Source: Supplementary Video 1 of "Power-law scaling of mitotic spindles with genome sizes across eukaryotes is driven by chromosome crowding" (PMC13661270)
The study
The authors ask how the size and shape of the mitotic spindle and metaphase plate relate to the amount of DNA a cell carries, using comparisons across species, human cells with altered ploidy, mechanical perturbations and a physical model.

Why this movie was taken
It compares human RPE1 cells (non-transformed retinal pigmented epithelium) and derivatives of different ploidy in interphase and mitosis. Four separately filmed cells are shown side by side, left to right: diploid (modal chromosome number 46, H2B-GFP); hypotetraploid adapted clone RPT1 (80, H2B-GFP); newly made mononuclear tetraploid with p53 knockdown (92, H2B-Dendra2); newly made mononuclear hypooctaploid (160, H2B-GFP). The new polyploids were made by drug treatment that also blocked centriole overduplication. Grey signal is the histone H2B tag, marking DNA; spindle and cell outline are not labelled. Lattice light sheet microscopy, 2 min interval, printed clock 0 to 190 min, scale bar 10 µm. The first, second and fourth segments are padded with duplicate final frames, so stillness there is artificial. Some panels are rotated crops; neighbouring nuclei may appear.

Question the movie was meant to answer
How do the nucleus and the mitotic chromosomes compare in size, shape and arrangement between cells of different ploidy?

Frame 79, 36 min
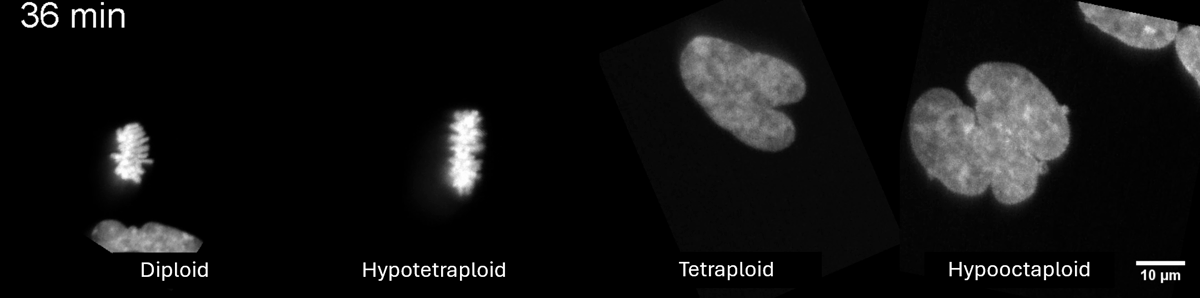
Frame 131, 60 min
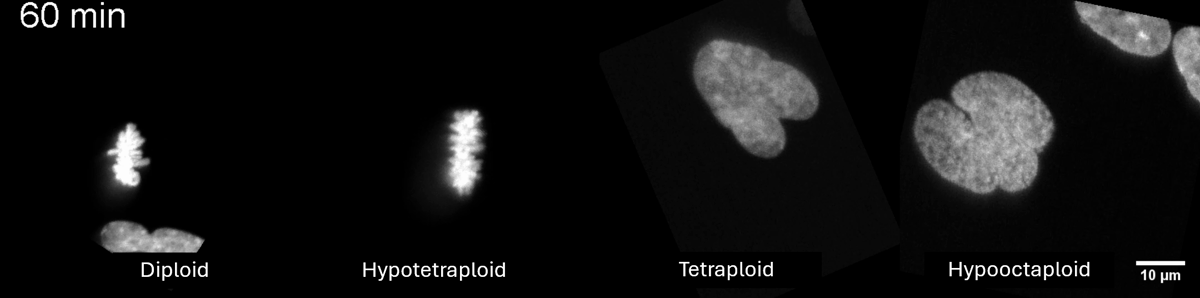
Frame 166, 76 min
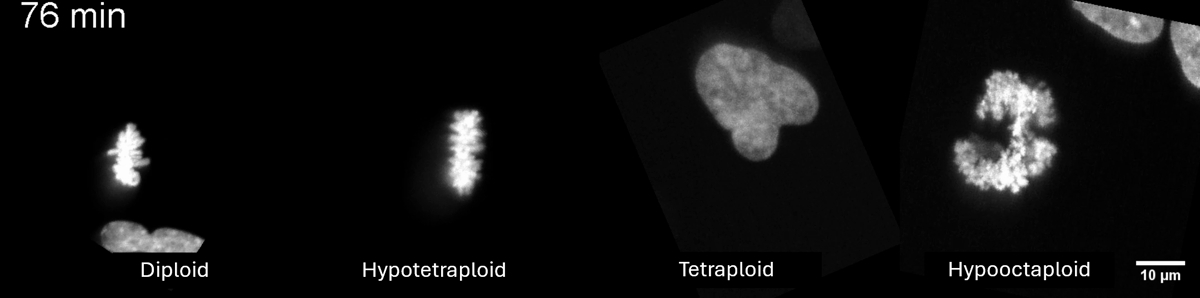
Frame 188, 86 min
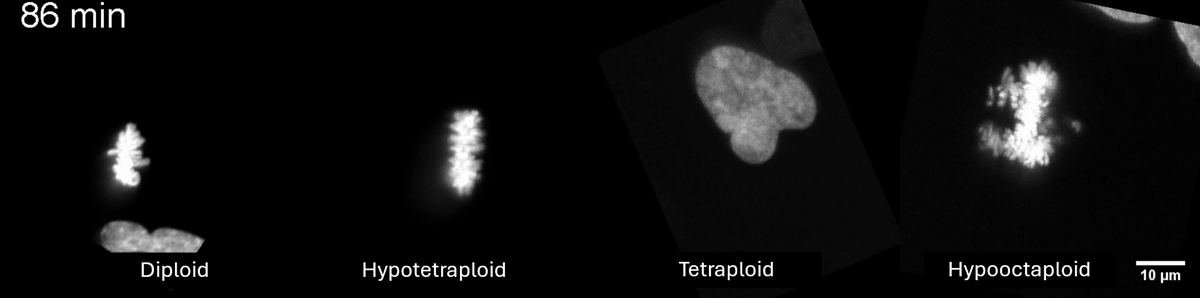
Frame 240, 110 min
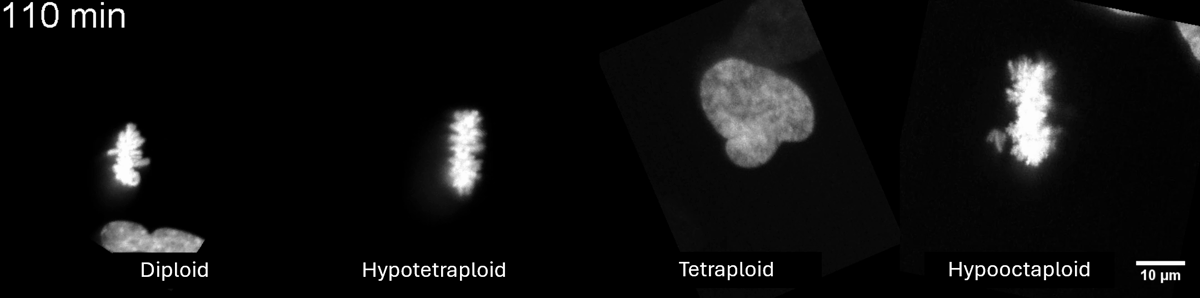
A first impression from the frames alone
Interphase nuclear clefts foreshadow the division axis. Seen: before boundary loss the hypooctaploid nucleus has a deep cleft on one side, sealed into a hole by about 64-70 min, and a second notch roughly opposite. At 76 min chromosome-free spaces open at both, on either side of a narrow chromosome bridge. At 80 min one corridor runs along the line joining them, and the plate at 86-92 min is roughly perpendicular to it. In the tetraploid the cleft-derived bay opens toward one face of the later plate, and the hypotetraploid slit also lies across its later plate. Panel rotation does not affect these within-cell relations. Inference: in lobed polyploid nuclei, clefts may hold or attract centrosomes and so help set the spindle axis, perhaps aiding bipolarity despite the large chromatin mass. Alternatively, centrosomes or microtubules made the clefts, or the match is chance in three cells.

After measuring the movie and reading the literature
Fold becomes spindle corridor in one cell
In 1 of 3 lobed human nuclei filmed, a deep fold in the nucleus turned with it and opened into the chromosome-free gap across which the chromosomes then lined up; in the other 2 the main fold did not match the division axis, and no spindle or centrosome was labelled.

The boldest claim kept is about 1 of 3 lobed cells: in the hypooctaploid cell, the main nuclear fold opens into the chromosome-free corridor across which the plate forms. The other two lobed cells go against a rule. Where the spindle poles sat, and what caused what, is untested, because only histone is labelled.

In the hypooctaploid, a deep fold closes over to leave a pocket that darkens from 0.46 to 0.28 of the nuclear median before the boundary is lost. The corridor then lies at 171-180° and the plate at 90-92°.

Does the fold foreshadow the axis? In the image it does not until late: it is 61-62° off at the start, about 50° near frame 106 and 17-18° just before boundary loss. But the nucleus turns. Correcting for that, the fold is only 4-5° from the axis even from the first frame. This favours the first reader for this cell, and I report it against my own preference for late alignment. The rotation estimate is weakest at boundary loss.

The same test fails elsewhere. After correction the tetraploid main cleft is 44-68° off and the hypotetraploid notches 18-42° off. The tetraploid bay opens at another, shallow notch, although it later faces one side of the plate. The diploid, with no deep cleft, also forms a clear centre in its chromosome ring, so a core needs no fold. One match within 5° among three cells has a chance of about 0.16 by arithmetic, before counting extra notches.

The likeliest account is ordinary. RPE-1 centrosomes position on the prophase nucleus through dynein and LINC; invagination and nuclear rotation are described there. Microtubules gather at invaginations of slippage tetraploids, though not cytokinesis-failure ones, and the source methods allow either route, so the fold's origin is open. Chromosomes ring a young spindle. In this cell such forces probably turned and deepened a fold that the spindle then used; that is inference.

The paper cites this movie for plate and spindle dimensions. No retrieved passage of text or peer review mentions the relation. Its figures were unavailable. The other three movies, in the frames sampled, do not show a lobed nucleus entering mitosis.

What is left as new is one followed cell. A fold that sets the axis there has about one chance in ten.

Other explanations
1. Chance plus choice of landmark, about 26%. For: only 1 of 3 cells matches; image-frame offsets just before boundary loss are 17°, 63°, 55-56°, mean 45°, as random angles give. A match within 5° has chance about 0.06 in one preset cell and about 0.16 in the best of three (arithmetic). Three notches widen the choice further. Against: in the hypooctaploid pocket and corridor are continuous in place, and the main cleft was the first reader's own landmark.
2. An existing fold sets the axis (first reader), about 12%. For: hypooctaploid nuclear-frame offset of 4-5° from frame 2 and continuity in place. Against: tetraploid main cleft 44-68° and hypotetraploid 18-42° off in the same frame; tetraploid bay opens at another notch.
3. Nuclear short axis alone, 2%. Hypooctaploid short axis about 150° against spindle 0-2°; diploid spindle about 175° lies along the projected LONG axis, 0-3°. 3D shape is unseen.
4. Display artefact, under 1%.

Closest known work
Nearest: PMC10791920 (opened by keyword). RPE-1 centrosomes take the shortest nuclear axis in prophase through LINC and dynein; discusses centrosomes deforming the nucleus and cites earlier centrosome-mediated invaginations. Same: nuclear shape, centrosomes and spindle start linked. Differs: near-diploid RPE-1 and cancer lines, no cleft-to-axis angle in passages read.
PMC13672370 (opened by keyword): slippage RPE-1 tetraploids have soft nuclei and microtubules at invaginations; not after cytokinesis failure. Differs: passages concern G1 shape, not the next spindle axis.
PMC5832872 (opened by keyword): prometaphase rosette and equatorial ring. Differs: no polyploidy or cleft.
PMC7262599 (opened by keyword): U2OS centrosomes under the nucleus and along its diameter before envelope breakdown. Differs: no clefts.
PMC8014196 (opened by keyword): review; nuclear cue for centrosome position open. PMC2850381 (not opened; abstract): BICD2-dynein tethers centrosomes to the nucleus in G2.
Left as new: one cell where a pre-existing deep fold, followed in time, becomes the corridor.

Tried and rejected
Main cleft as predictor in all lobed cells: fails in 2 of 3, both in the image frame late and in the nuclear frame. The tetraploid's 12° image-frame match in frame 2 does not last and is lost on rotation correction. My first claim that the hypooctaploid match arises only in late prophase: narrowed, since it holds in the image frame but not in the nuclear frame. Projected nuclear short axis: fails in hypooctaploid and diploid. Tetraploid bay as descendant of the main cleft: rejected. Rotation alone for the 32-35° swing after frame 106: texture gives about 21° by frame 164, so some reshaping. Frame 131 inner point in a check: edge detection error, discarded. Diploid rotation after boundary loss: correlation down to 0.71, not used. Other movies: wrong stage.

